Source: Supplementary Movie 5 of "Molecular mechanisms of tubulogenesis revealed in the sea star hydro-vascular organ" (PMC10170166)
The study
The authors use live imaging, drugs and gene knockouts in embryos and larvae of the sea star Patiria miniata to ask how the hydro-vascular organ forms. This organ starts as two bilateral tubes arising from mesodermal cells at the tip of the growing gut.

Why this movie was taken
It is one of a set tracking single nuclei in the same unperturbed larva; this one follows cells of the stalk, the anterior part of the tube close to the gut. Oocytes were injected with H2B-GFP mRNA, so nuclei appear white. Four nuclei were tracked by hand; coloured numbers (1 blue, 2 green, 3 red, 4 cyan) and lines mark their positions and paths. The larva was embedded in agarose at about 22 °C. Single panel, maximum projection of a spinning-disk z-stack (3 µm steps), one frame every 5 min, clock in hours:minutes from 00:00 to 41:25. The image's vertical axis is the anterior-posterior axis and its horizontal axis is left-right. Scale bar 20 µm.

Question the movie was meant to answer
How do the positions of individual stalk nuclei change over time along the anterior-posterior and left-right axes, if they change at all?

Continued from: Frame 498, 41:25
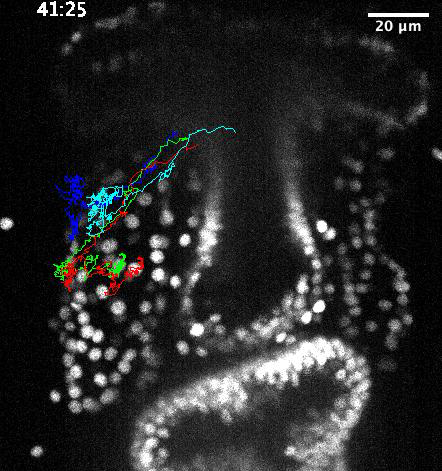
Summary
The larva extends two hydro-vascular tubes from the gut tip, and the tracked stalk cells behave as part of a deformable epithelial wall. From 00:00 to about 09:00 they travel from the anterior rim around the shoulder into one tube, in bouts (until about 02:05, then 05:35–08:50) separated by near-stillness. The tube's tip moves about 29 µm posteriorly by 03:50 and roughly 40 µm by 11:40, without sustained advance later. Spacing changes within the file, and whole-larva drift alone would not produce this; cells probably rearrange or stretch while the sheet shifts.

After about 11:00 the cells mostly shuffle. Nuclei 2 and 3 leave the outer wall between about 22:30 and 27:35, then cross the broad face toward the gut. Nuclei 1 and 4 drift anteriorly until about 24:00; 1 then returns posteriorly.

Cells divide near the stalk and in both tubes, so proliferation accompanies movement, and one tube cell probably dies around 09:00. Mouth, stomach and oesophagus cavities appear later. A second larva shows a mouth cavity and then a stomach lumen in the same order (Supplementary Movie 8), so development may contribute as well as changing depth, which makes small tube movements hard to interpret.

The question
Partly answered: stalk nuclei change position on both axes, but the amounts include body movement. By 11:40, nuclei 1–4 lie about 24, 44, 42 and 32 µm posterior, and 27, 40, 41 and 47 µm outward, of their starts. Afterwards 2 and 3 change little along the anterior-posterior axis but return about 18–21 µm toward the gut; 1 ends about 9 µm farther posterior, and 4 about 7 µm farther anterior. Frames 00:00, 03:50, 11:40, 21:20 and 41:25 show this. The early run is convincing because neighbours move unequally. Four nuclei tracked in the body of the same tube (Supplementary Movie 6, left tube) also move about 34–42 µm posteriorly by 09:15, but at most about 15 µm outward, so the posterior run is shared with the tube while the long outward run is special to the stalk. The later inward shift could include rolling in depth. The projection cannot separate active migration from tissue deformation.

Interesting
Nuclei 2 and 3 overlap for many hours at the outer wall, separate around 24:00, then rejoin and cross the tube together. They may be adherent neighbours in a shared layer; confidence is moderate, because depth is hidden. Membrane labelling with three-dimensional tracking, plus mosaic cadherin loss, would test this.

The opposite tube's wall indents from around 06:05, most deeply (about 7 µm) near 07:25, then becomes shallower, and the tracked tube's bulges also reverse. Fluctuating lumen pressure or contractility could cause this; confidence is low, given possible tilt. Membrane and lumen markers, then myosin inhibition or lumen puncture, could separate the causes.

A compact nucleus in the tracked tube breaks into scattered specks at about 09:00–09:50. Apoptosis during outgrowth is likely, but it is a single case; a caspase reporter across many larvae would show whether cell death helps to shape the tube.

Division orientation varies: tracked-tube divisions at 01:40 and 08:20 separate across the tube, one at 18:00 mostly along it. The study's own comparison of division angles (56 cells) is labelled not significant, so a consistent orientation bias is unlikely, and elongation probably relies more on cell movement.

